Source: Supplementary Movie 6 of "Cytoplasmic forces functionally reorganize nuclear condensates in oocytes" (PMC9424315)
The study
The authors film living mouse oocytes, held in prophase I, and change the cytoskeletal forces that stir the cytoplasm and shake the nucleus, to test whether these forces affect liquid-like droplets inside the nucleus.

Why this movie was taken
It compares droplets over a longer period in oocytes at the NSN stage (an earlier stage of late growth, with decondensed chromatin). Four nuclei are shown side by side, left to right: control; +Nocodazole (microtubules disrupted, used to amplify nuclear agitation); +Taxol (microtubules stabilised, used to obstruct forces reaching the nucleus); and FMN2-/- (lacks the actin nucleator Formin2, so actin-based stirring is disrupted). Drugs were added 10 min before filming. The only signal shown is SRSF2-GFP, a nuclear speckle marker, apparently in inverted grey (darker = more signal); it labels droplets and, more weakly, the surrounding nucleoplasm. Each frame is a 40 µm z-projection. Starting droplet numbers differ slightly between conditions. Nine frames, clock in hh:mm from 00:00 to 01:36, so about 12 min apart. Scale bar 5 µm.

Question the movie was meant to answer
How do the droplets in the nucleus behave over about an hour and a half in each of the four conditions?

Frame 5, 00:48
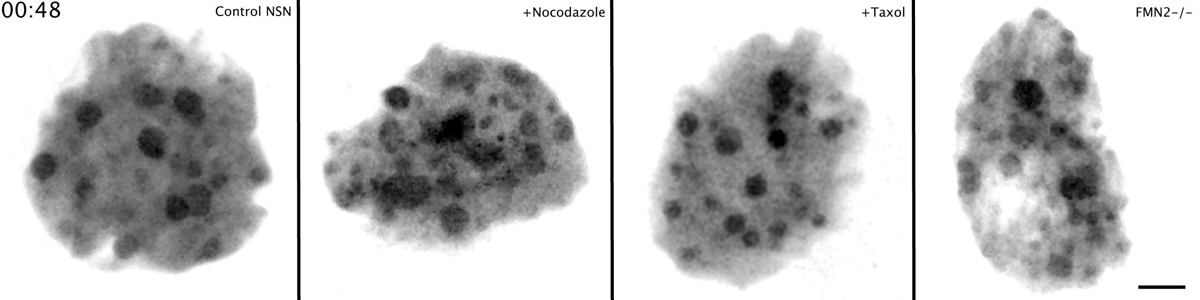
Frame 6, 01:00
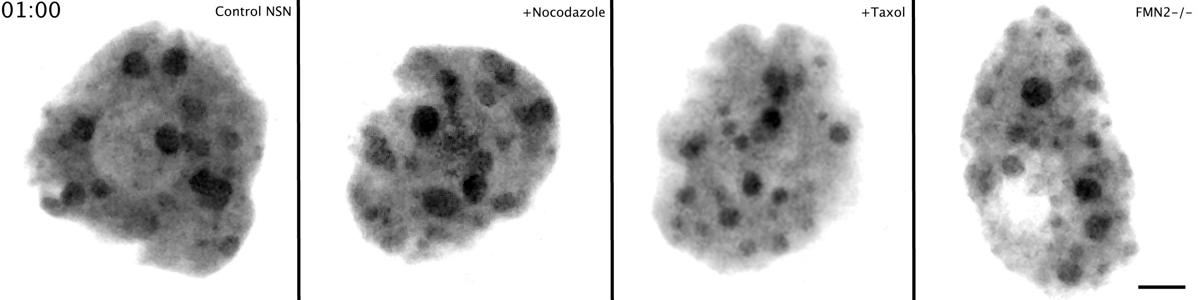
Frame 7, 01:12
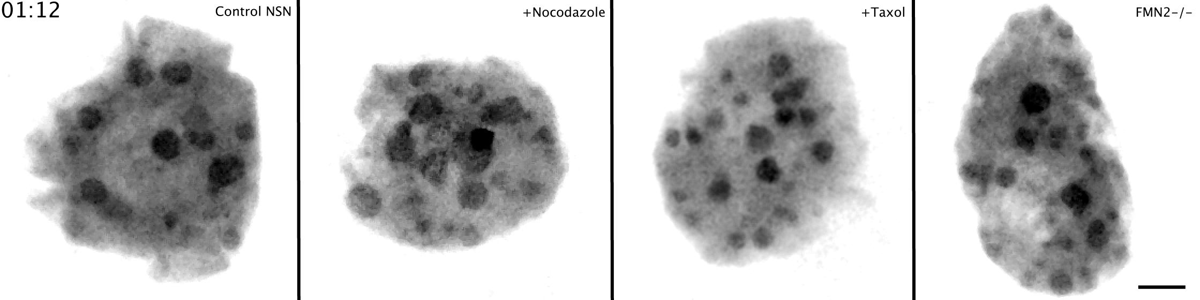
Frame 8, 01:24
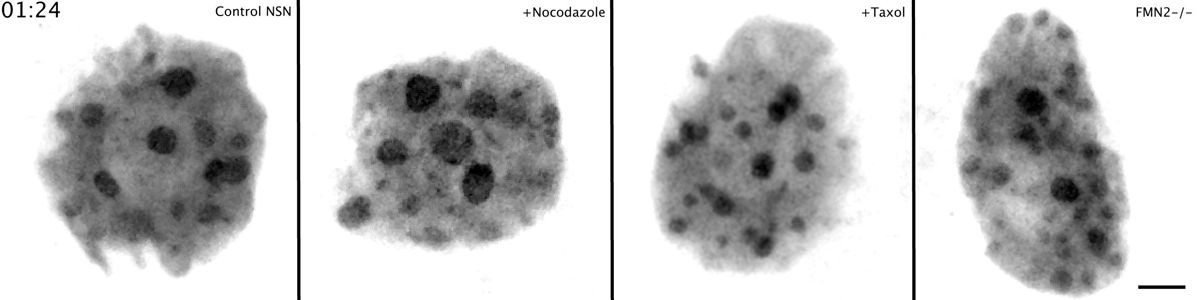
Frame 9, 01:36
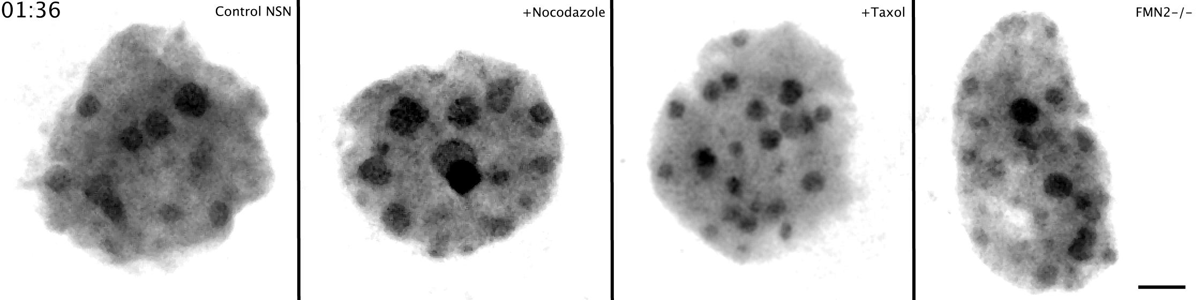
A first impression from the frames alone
The darkness of the angular SRSF2 body is not explained by overlap with the pale droplet beside it. At 01:36 the body is uniformly dark, including the part that extends past the pale droplet's edge. If only these two objects were adding signal in depth, only their shared area should be darkest. The body is therefore probably dense itself, or stacked on another droplet of nearly the same outline, or smeared or summed by movement during the stack. Its outline is also angular rather than round, unlike a relaxed liquid drop. A blocky dark patch at 01:12 and an unevenly dense oval at 01:24 may be the same object, but identity is not certain. If the high density is real, strong agitation may have produced a condensate that is denser or slower to relax. Clipping hides its true intensity.

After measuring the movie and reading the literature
Very dark angular speckle: probably an imaging effect
A pitch-black, blocky speckle in the nucleus of one nocodazole-treated mouse oocyte is real in the pixels, but it needs only about 1.3 to 1.5 times its neighbours' signal and most likely reflects droplets piled up or moving during the scan, although this could not be proven without the raw slices.

First, what could not be shown. Whether this body is truly dense needs raw optical slices, and whether it is stiff needs bleaching or relaxation data; neither is available. I tested whether the movie is a sum or a maximum projection, and the answer was mixed. The explanation below is therefore a best guess.

What is seen: in one frame of one nocodazole-treated NSN nucleus, one SRSF2-GFP body is almost wholly black, 798 pixels (about 9.4 µm2), 80% of them zero. The part beyond the pale droplet is just as black, so the first reader is right that this overlap is not enough. A similar patch is present in frame 7 and a partly black oval in frame 8, with identity unproven.

What is inferred: the display has little room left above background, and the body needs at least 1.3-1.5 times its neighbours' excess to clip (calculated). Two ordinary droplets in line would suffice if signal adds. A droplet moving with the scan could also be counted in extra planes: stacks take at least 20-32 s by the Methods, and in single-plane Movie 4 a nocodazole droplet fades and returns over about 5 s. Movie 6 was also smoothed for display. In Movie 5, a droplet without drug is fully clipped in 1 of 8 SN frames and not later. Nocodazole is thus not required for blackness.

What counts against this: within Movie 6, full clipping appears in 2 of 9 nocodazole frames and 0 of 27 frames of the other panes. The Movie 5 droplet is round, and its apparent area was nearly twice as large as later, so it may itself be a stack. Edge fading in the nocodazole pane matches a synthetic sum, but droplet signal rises too little with size (56 to 67 over 1.72 to 2.88 µm, 130 droplets) for a pure sum, and single-plane edges also fade. If the projection is a maximum, stacking would not darken the body.

The angular outline is not clearly unusual: the four-fold component is 0.046 and 0.053 near the clip level, against up to 0.065 in eight neighbours, although one contour merged with a neighbour gives 0.086.

The paper prints the body in Supplementary Fig. 6f without comment and reports unchanged droplet shape and total signal when agitation changes. I put stacking, fusion or scan motion at about 70% and a truly denser condensate at about 12%. The claim covers this one body only.

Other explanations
- Overlap with the visible pale droplet alone: rejected, the outer half is equally black. <2%.
- Genuinely denser or slower-relaxing condensate: not excluded; favoured if the projection is maximum-type, and by full clipping being confined to nocodazole within Movie 6 (2 of 9 against 0 of 27, one nucleus each). Against: partial rather than full blackness in frame 8, same blackness in 1 of 8 undrugged SN frames, shape broadly within the neighbours' range, and paper-level report of unchanged droplet shape and total SRSF2-GFP. About 12%.
- Local processing or display fault, debris, or filter effect: Movie 6 was smoothed and mean-filtered, but the published figure shows the same body. About 10%.
- Frame-wide exposure change: background 137 in frame 9 is within 108-139. About 2%.
- Remainder unknown.

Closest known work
PMC9424315 (opened): nearest; prints the same body and reports faster coalescence under nocodazole, with shape and total signal unchanged. It does not discuss this body. Left as new: only the unexplained blackness of one body, which is not shown to be biological.
PMC11982682 (passages opened): speckles aggregate from NSN to SN; maximum projections of antibody stain, no agitation test.
PMC7054987 (passages opened): active diffusion of large objects in mouse oocytes; oil droplets and nucleus, not condensates.
PMC10154025 (abstract opening only): hardening of viral condensates, a different system.
Five searches returned no report of a denser angular speckle under agitation.

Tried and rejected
Sum-versus-maximum test: edge profiles, size scaling and background slope disagree, so projection type stays unresolved; overlap of the Movie 5 pair (253 against 246 and 227) is too near clipping. Toy scan-motion model (5 planes against 3 at 0.5 µm/s) assumes summing and 0.5 s per plane. Outline modes did not establish a non-liquid shape. Identity across frames 7-9 not secure at 12 min spacing. Movie 4 not used for density between panes because display scaling is unknown; a first script failed, rerun in a check. Movie 7 (simulation) opened but not measured.

